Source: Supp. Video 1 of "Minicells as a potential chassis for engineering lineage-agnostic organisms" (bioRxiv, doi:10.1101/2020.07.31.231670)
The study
The authors work with minicells, small bacterial cells without chromosomal DNA that come from aberrant divisions of a mutant Escherichia coli strain (the progenitor cells). They ask whether minicells can be prepared, purified and used to express introduced genes, as a possible starting point for building synthetic cells.

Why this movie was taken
It is the basic transmitted-light record of the minicell-producing strain. The strain used in the paper is DS410; the caption does not name it or mention a plasmid. The caption says brightfield; the paper also describes phase contrast, and the frames have that look (dark cells, bright halos). There is one greyscale panel and no fluorescent marker. According to the methods, cells were on 1.5% low-melting agarose pads with LB medium at 37°C. The printed clock is hours:minutes, from 00:00 to 14:45 over 60 frames, which works out to about 15 min per frame (the methods state 40 min). No scale is given.

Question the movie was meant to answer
How do cells of this strain grow and divide over time, and what sizes and shapes of cells are seen?

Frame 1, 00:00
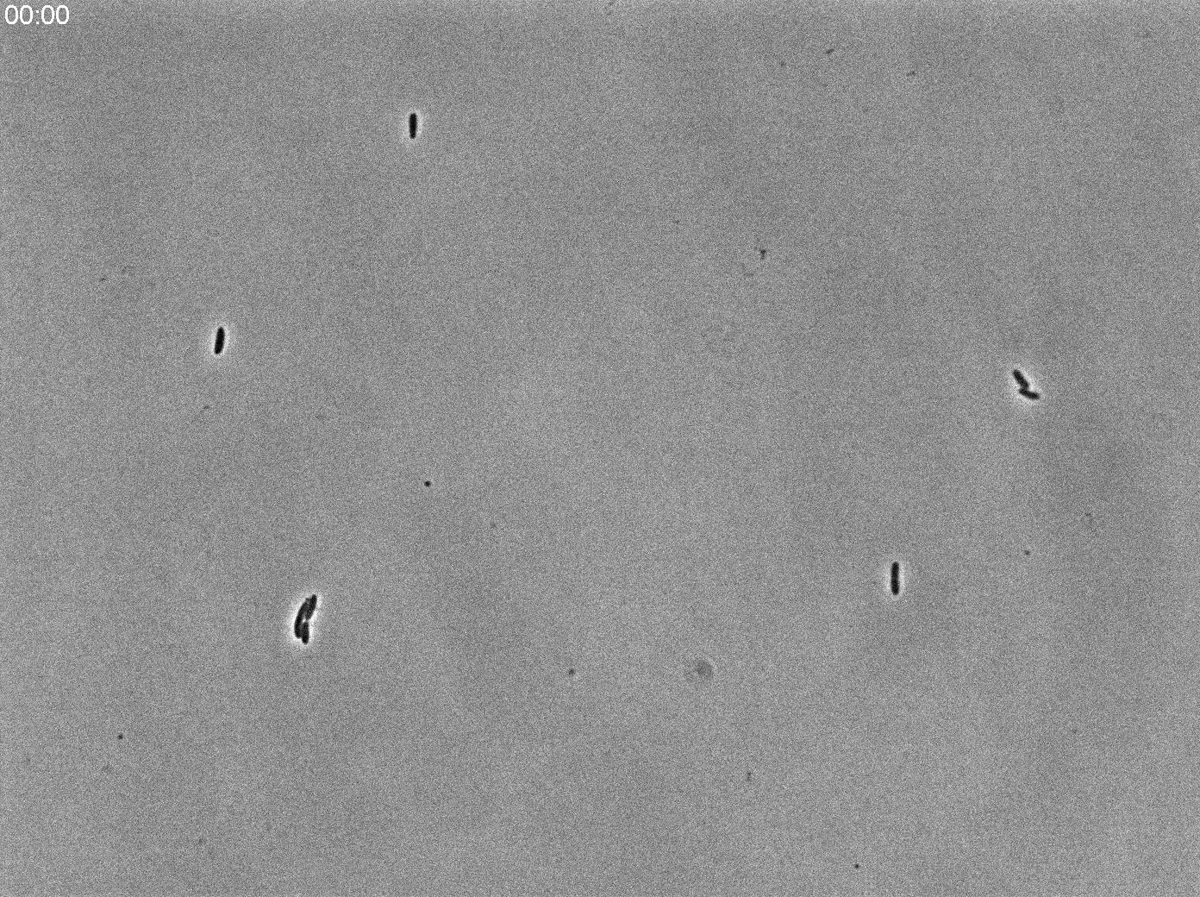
These are *E. coli* progenitor cells that can place their division septum wrongly. In normal *E. coli*, the Min proteins oscillate between the poles and keep the tubulin-like FtsZ from assembling a ring there, while nucleoid occlusion discourages cutting across the chromosome, so division falls at midcell. In minicell strains such as DS410 (probably the one here), the Min block is known to be defective. A polar ring can then pinch off a small sphere with cytoplasm, ribosomes and any plasmid, but no chromosome, so it can make protein for a while but cannot grow or divide. Because each polar division uses up a chance to divide at midcell, the rods left behind tend to be long and uneven. The movie asks how this plays out as founders become colonies on warm, nutrient-rich agarose.

At the start the pad is sparsely seeded: three solitary rods, two rods touching end to end at an angle, and a cluster of about three. The pair are probably recently separated sisters. All are fairly short and uniformly dark, consistent with dense, intact cytoplasm, and none is a filament. No minicell can be identified with confidence: scattered tiny dots could be free minicells or debris, and without a DNA marker only their later behaviour can help, since minicells should stay small.

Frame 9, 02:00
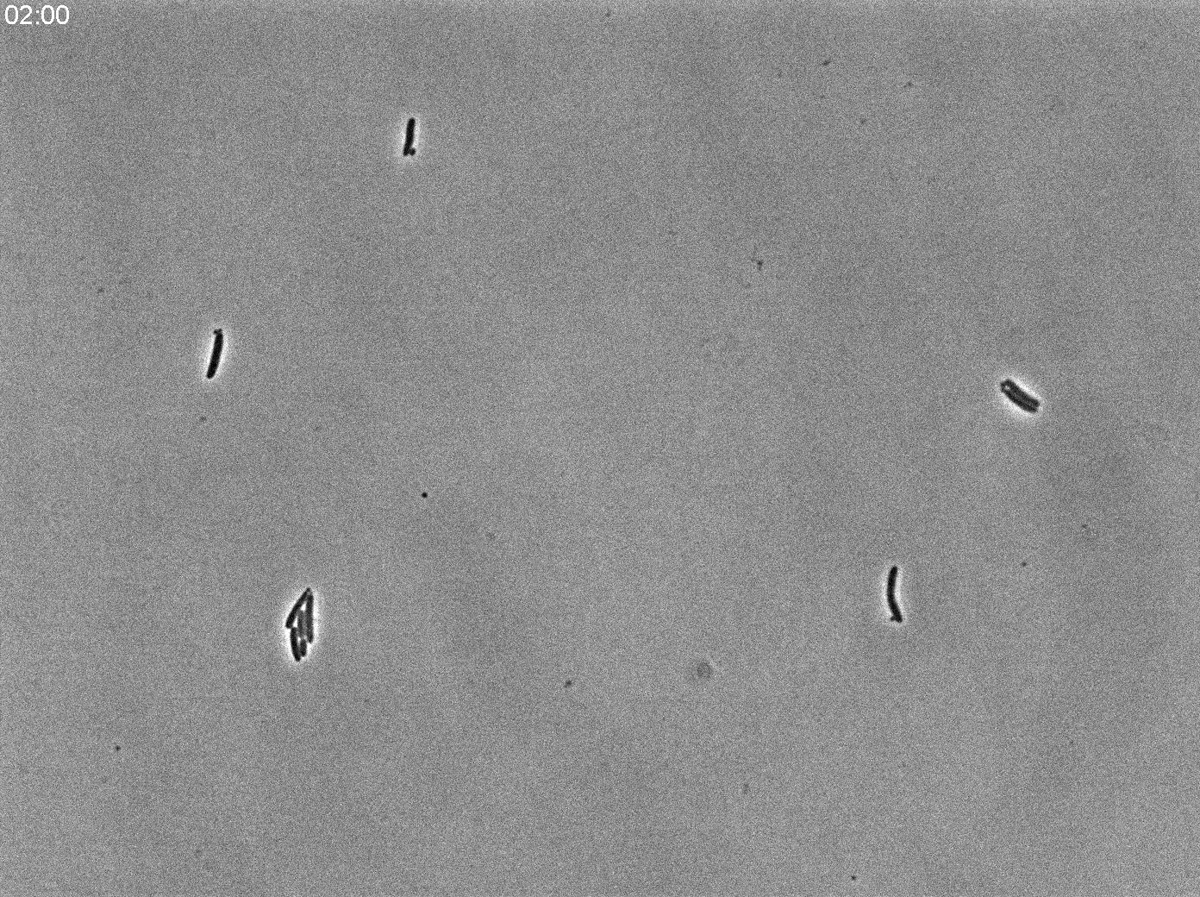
The founders are growing, and some spend their first divisions at a pole. There is no true standstill: the founders' combined area rises about 7% in each of the first 15-minute intervals and about 10% by 01:45, and the three solitary rods reach roughly 1.5 to 1.9 times their starting length without separating at midcell. That is slow for *E. coli* in LB at 37°C, and the gradual speeding-up suggests they are still adapting to the pad.

The uppermost rod pinches a tiny knob at one pole at 00:45, and the left rod does so by 01:00. By 01:30 the uppermost rod's knob is displaced sideways and the rod's pole pushes past it, as expected if the septum has closed, although a residual envelope tether cannot be excluded. The left rod has a second knob by 01:45, the lower rod one by 02:00, and the pair and the cluster each show small bodies at their upper poles. These are the best minicell candidates so far, probably made by FtsZ rings at unprotected poles.

Rod-sized division still occurs: in the cluster, a long cell splits by 01:45 and a second by 02:00, leaving about five cells. The touching pair, growing against each other, have slid side by side.

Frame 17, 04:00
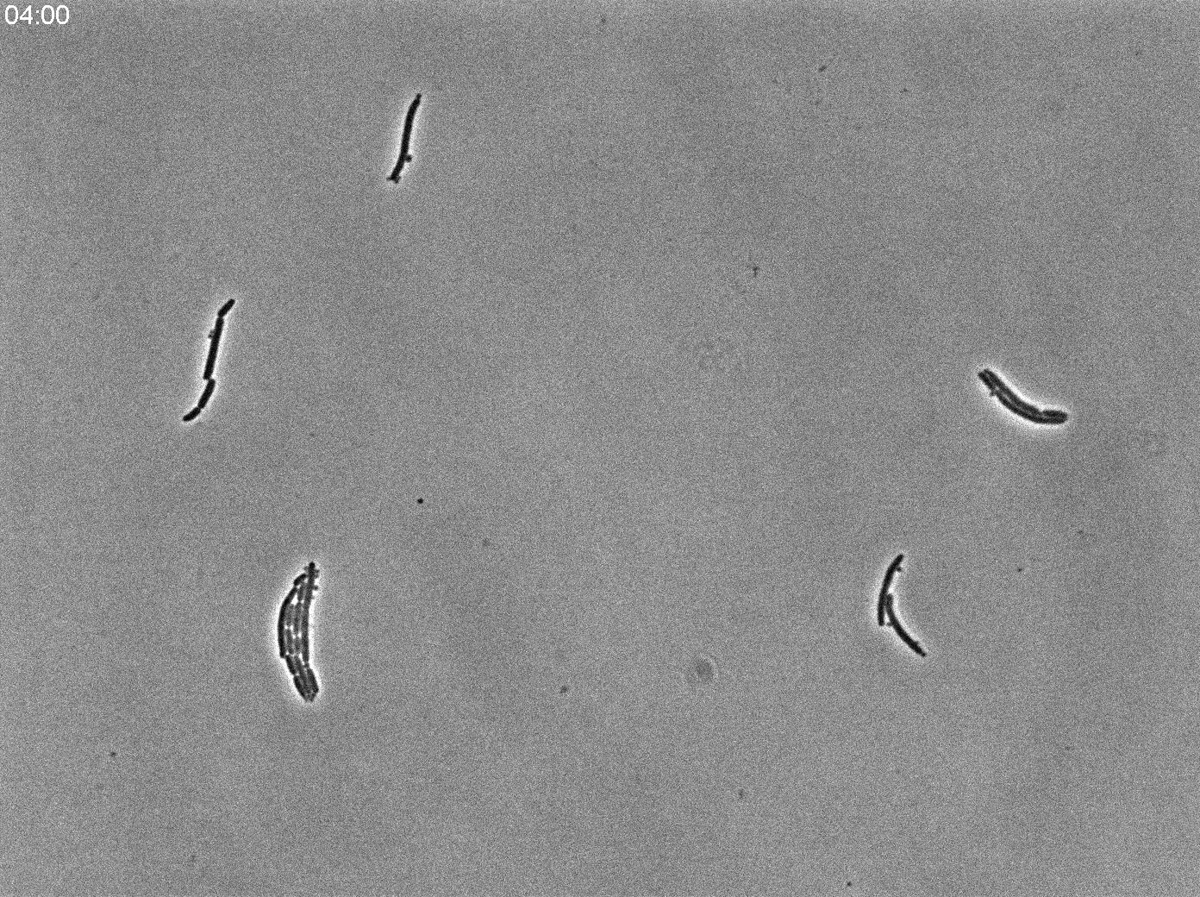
The progenitors have sped up and now divide both at poles and internally, at irregular positions. The left solitary lineage grows about 2.6-fold in two hours, a doubling time near 85 to 90 minutes, faster than before but still slow for *E. coli* in LB. It constricts internally by 03:00, and by 04:00 it is a chain of four: one long cell, one medium and two short end cells. The long cell is roughly three times its short neighbour, as expected if FtsZ rings choose among several chromosome-free gaps without Min guidance. The short cells are far larger than the knobs and probably contain chromosomes.

The uppermost rod more than doubles in length without resolvable internal separation, while its lower pole gathers more tiny bodies and its upper pole tapers. The lower solitary rod, already carrying a knob at one pole, pinches at the other by 02:30. Polar division therefore recurs and uses both ends of a cell. Older knobs stay tiny and now lie along the flanks as rods extend past them, which strengthens their identity as minicells; similar bodies appear beside the cluster.

The lower solitary rod kinks at midcell by 03:15 and separates by 03:30, and its growing daughters slide past each other. The cluster's cells align into a curved bundle.

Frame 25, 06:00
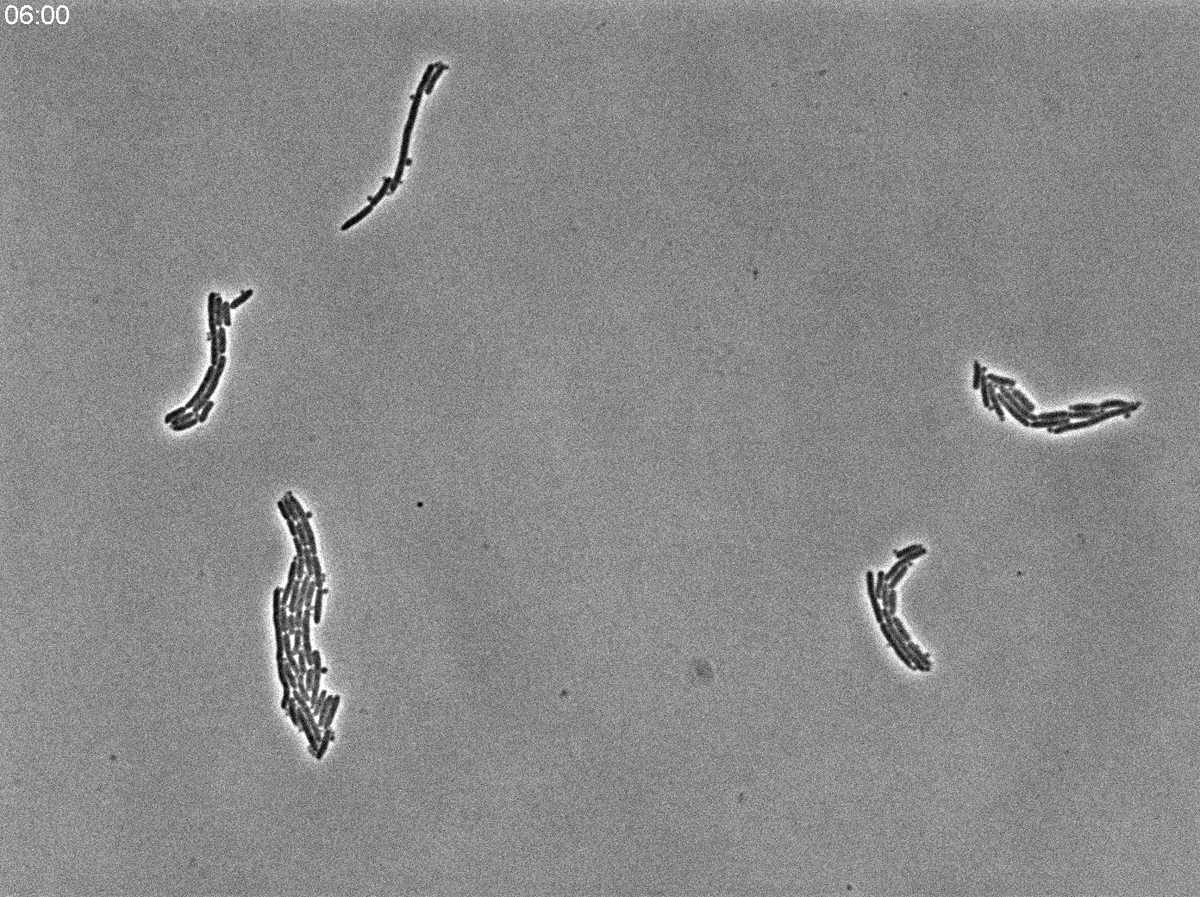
The progenitors are now turning from chains into microcolonies, still dividing at uneven positions. The uppermost rod, undivided to the eye at 04:00, separates internally near its upper end by 05:15 and near its lower end afterwards: by 06:00 it is one very long middle cell with much shorter cells beyond or beside both ends. Its total area rises about 2.5-fold, so doubling remains near 90 minutes. The middle cell is several times longer than the shortest rods, though it may contain unresolved septa. A rod that misses midcell divisions probably keeps replicating its chromosomes and cuts between them later.

Its flank knob stays tiny throughout, as do those beside the left lineage and the large bundle. Growing debris-free beside dividing rods, such non-growing bodies are best explained as minicells, though their DNA content is untested.

Daughters elongating against each other buckle at the fresh septa and slide side by side. The left chain folds this way from 04:15, the right pair becomes a zigzag, and the bundle nearly doubles in length while its lower end, from about 05:00, splays into hinged rods, probably from growth pressure against friction with agarose.

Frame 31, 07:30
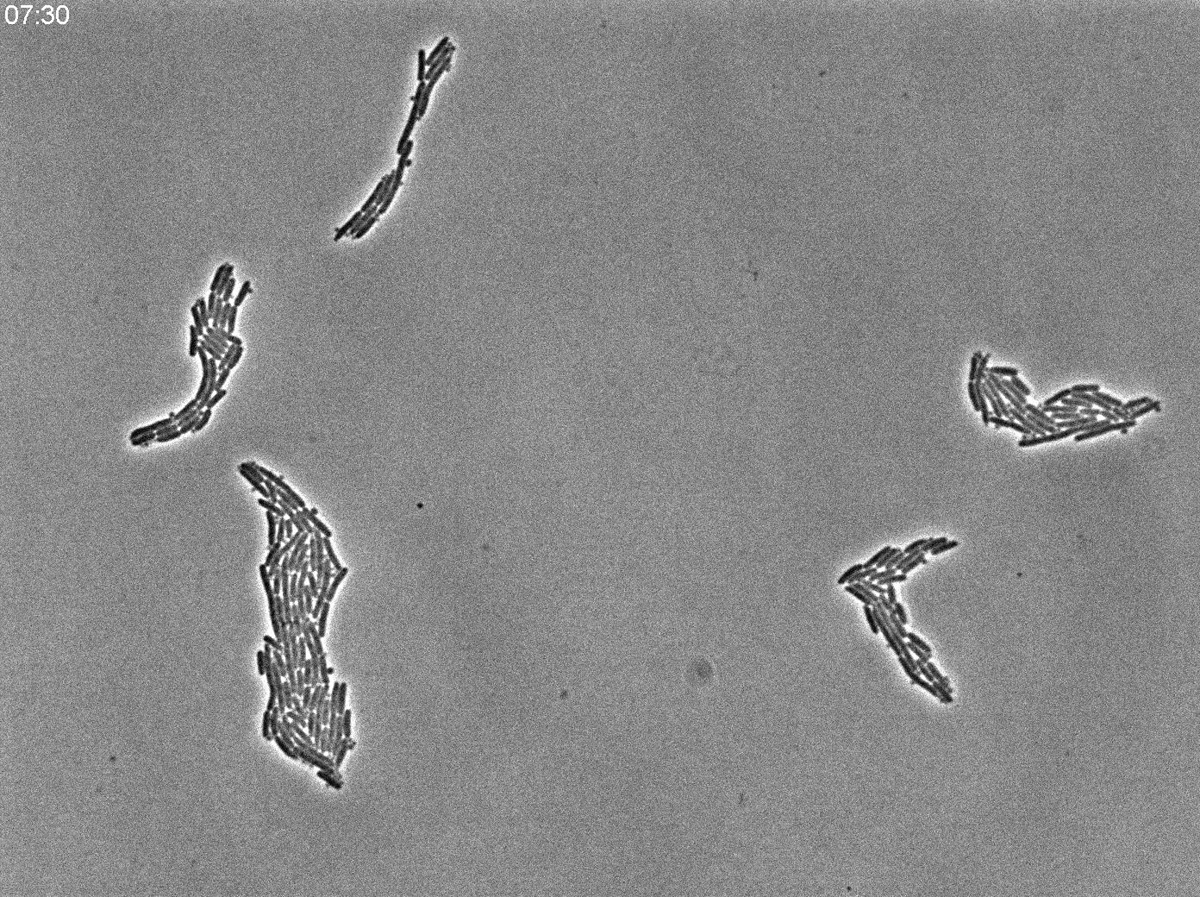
The progenitors keep dividing at about the same pace, but new growth now goes mostly into widening the colonies. The large bundle lengthens by about a quarter yet becomes about 1.7 times as wide, so its area roughly doubles in 90 minutes. A long file probably resists being pushed along the agarose, so compressed cells buckle or slip sideways instead. Edge cells of the bundle hinge outward into corners from 06:30, the left colony gains a patch of rods lying across its axis, and the lower right colony sharpens from an arc into a V. All still appear to be single layers.

The uppermost lineage's very long middle cell gives way to shorter rods, with only a narrow waist left in single file, so missed divisions there were delayed rather than lost. Rod lengths remain uneven. Tiny bodies on that lineage's flank and beside the bundle have not visibly enlarged while the rods around them doubled, further supporting their identity as minicells.

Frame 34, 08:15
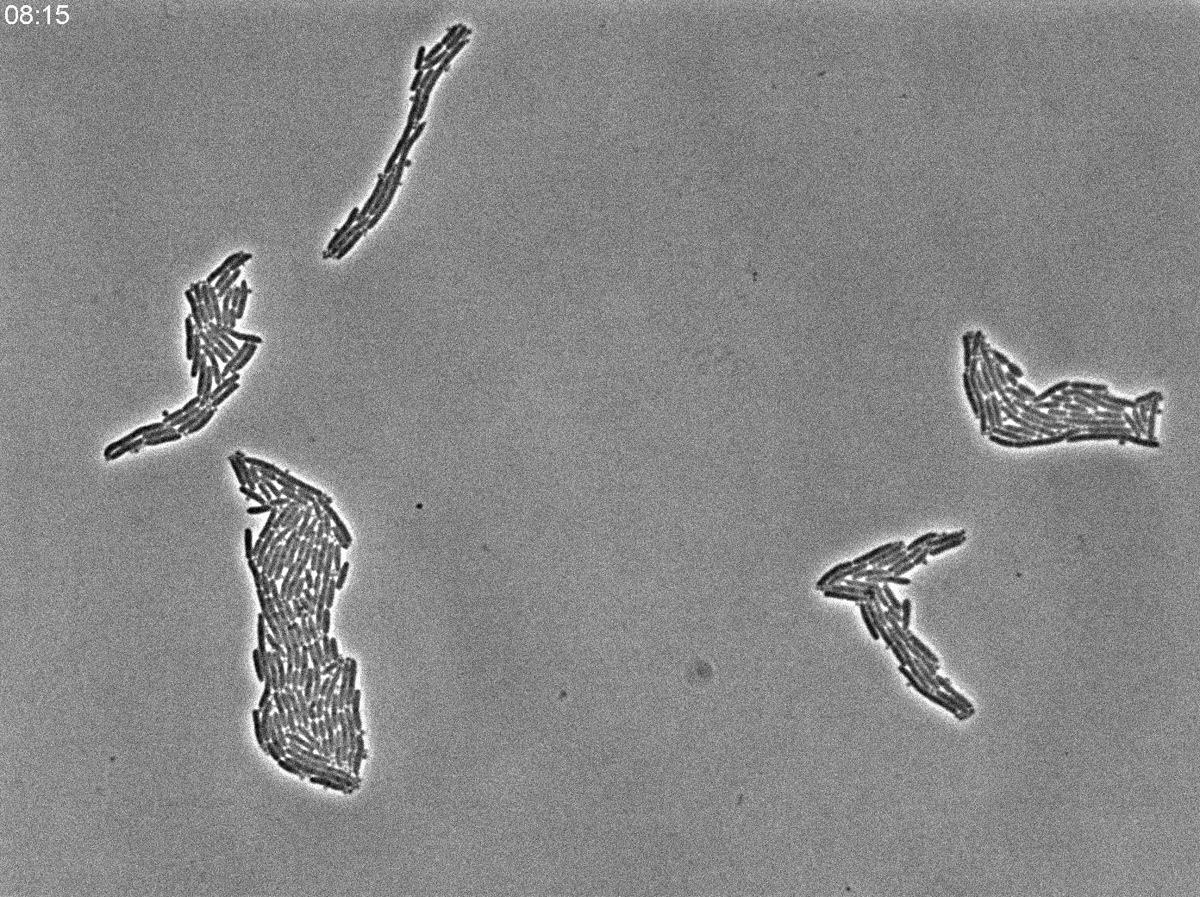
The colonies are relieving growth pressure by rotating and slipping cells at their edges, so their ragged outlines are becoming smoother. The large bundle lengthens by only about 5% in 45 minutes but widens by more than a third, in line with the earlier 90-minute doubling. Its pointed lower tip becomes a blunt end capped by rods lying along the border. The right colony does the same later, as rods at its tip swing across the axis between 08:00 and 08:15. Cells pushing from behind probably turn edge rods parallel to the boundary, as in other *E. coli* monolayers under agarose (PMC6180060).

The first hints of crowding out of the plane also appear: small dark spots, probably overlapping or tilted cells, show at the V's junction and midway along the bundle from about 08:00.

Hinges in the chains are temporary: the corner on the bundle's flank opens by 08:00, leaving one rod angled outward. The thinnest colony still elongates, by about 15%, while rods slip alongside its single-file waist.

Minicell-like bodies remain tiny along several flanks. One beside the bundle is no longer distinguishable as rods expand around it, so counting at the edge will increasingly miss minicells. Paler interior rods are probably a phase-contrast effect, not dying cells.

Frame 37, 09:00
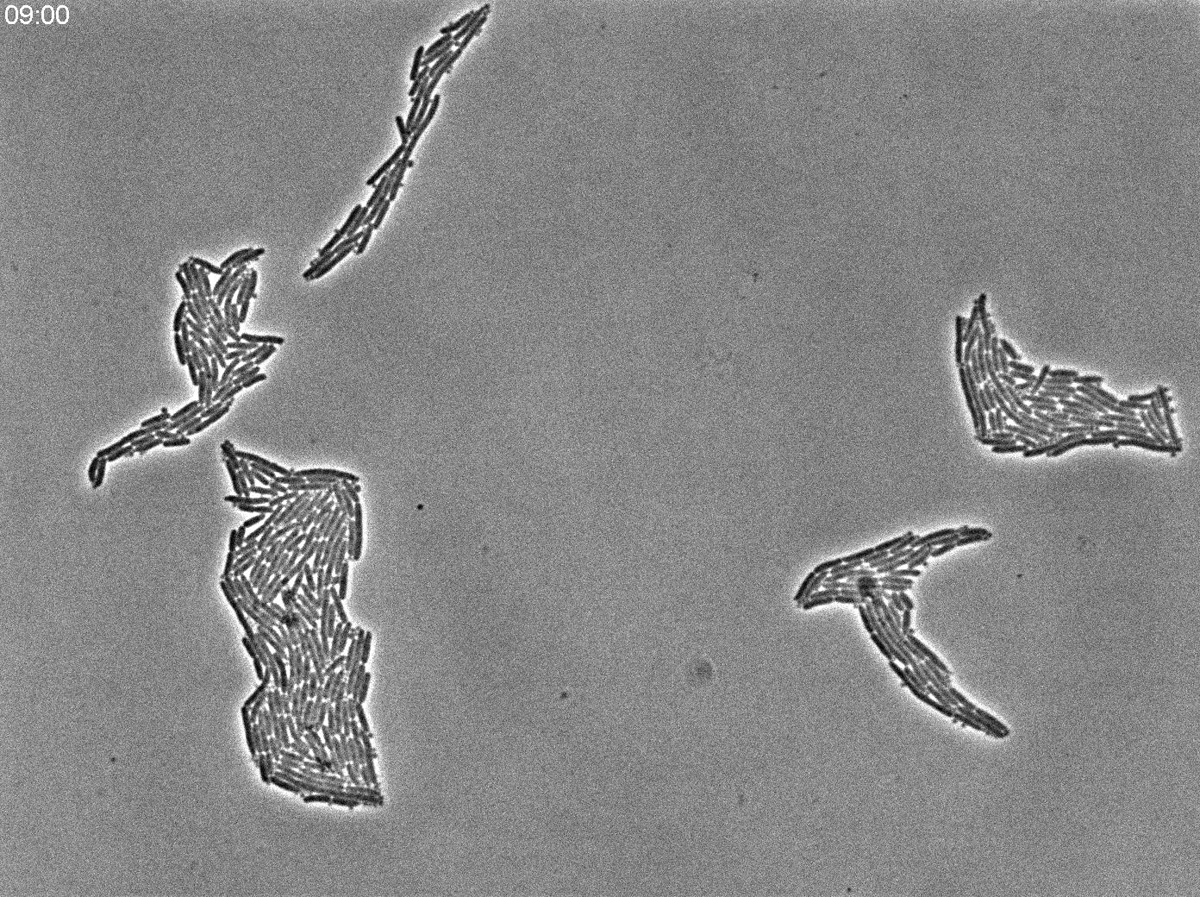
The colonies are probably starting to grow into the third dimension, because crowded rods can no longer make all their room sideways. The dark spots at the junction of the V-shaped colony's arms and midway along the large bundle, barely visible at 08:15, enlarge through 09:00, when a fainter one is visible near the bundle's lower end. Overlapping or tilted cells would look darker this way. In other *E. coli* colonies under agarose, a second layer starts near the colony centre once compression exceeds what holds the rods flat, typically at about 250 cells on 1.5% agarose (PMC4208374). Lysis is less likely, since dying cells usually turn pale, but minicells squeezed above the rods could contribute.

Sideways growth continues: the bundle gains about 10% in length and about 30% in width, as rods turn along its upper border. The thin colony lengthens by about a fifth while rods at its waist splay outward, and the left colony's tip pair hinges. Tiny bodies still dot the margins without visible enlargement, but overlap will increasingly hide minicells inside.

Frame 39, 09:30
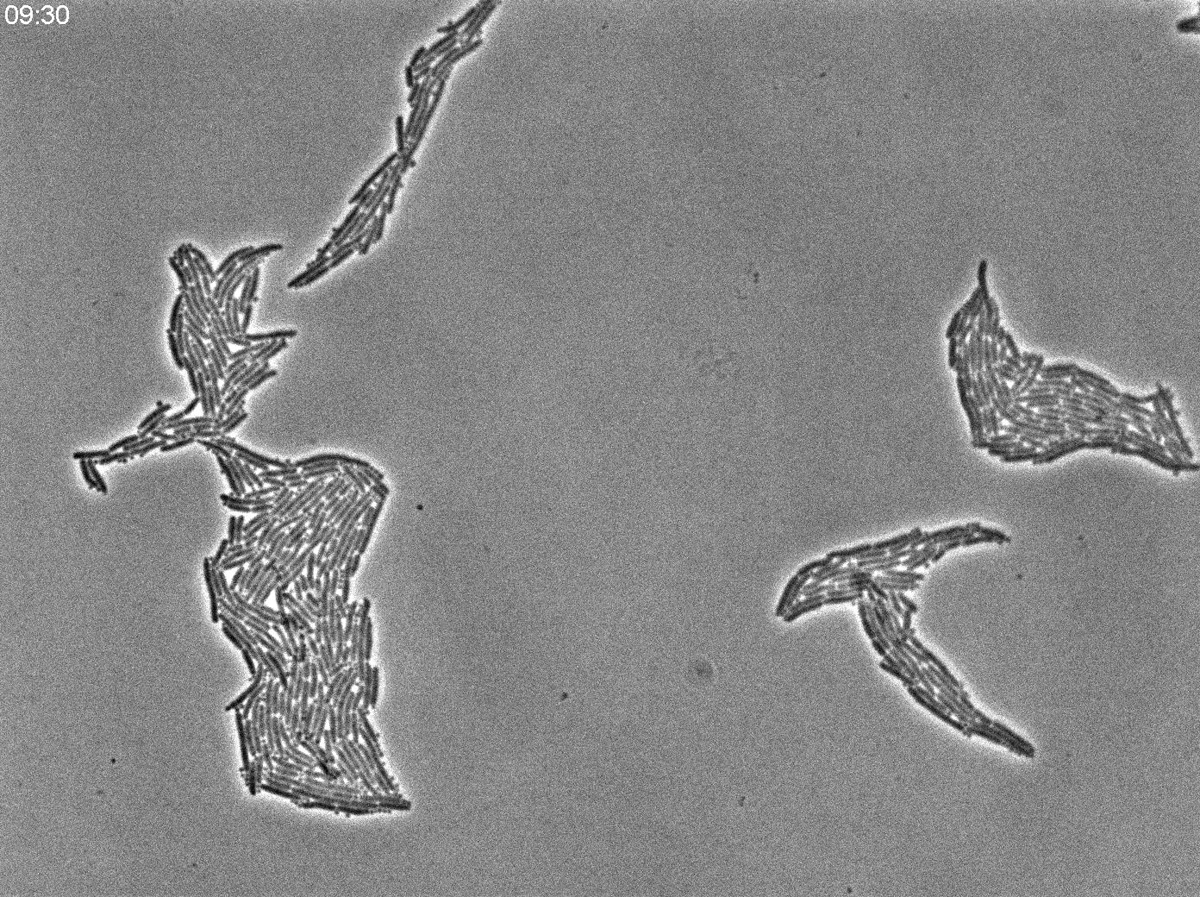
Two founder lineages have now grown into each other. The large bundle's upper tip, clearly separate at 09:15, touches the left colony's narrow base by 09:30, so lineage can no longer be read from colony outline there. Growth continues without visible slowing. The bundle's lower border lengthens by roughly a quarter to a third, while rods at its upper outer corner swing from a square shoulder into a slanted point. The right colony pushes a single rod out from its tip, and the left colony's tip pair opens into a hinge.

Overlaps persist: the dark core at the V junction is still there at 09:30, and the bundle's spots resolve into rod-like shapes, which favours tilted or overlapping rods over lysis. All colonies blur at 09:30, so the paler look of these spots is a focus effect and does not show rods dropping back into the first layer. Minicell-sized bodies remain along the bundle's lower margins, still tiny.

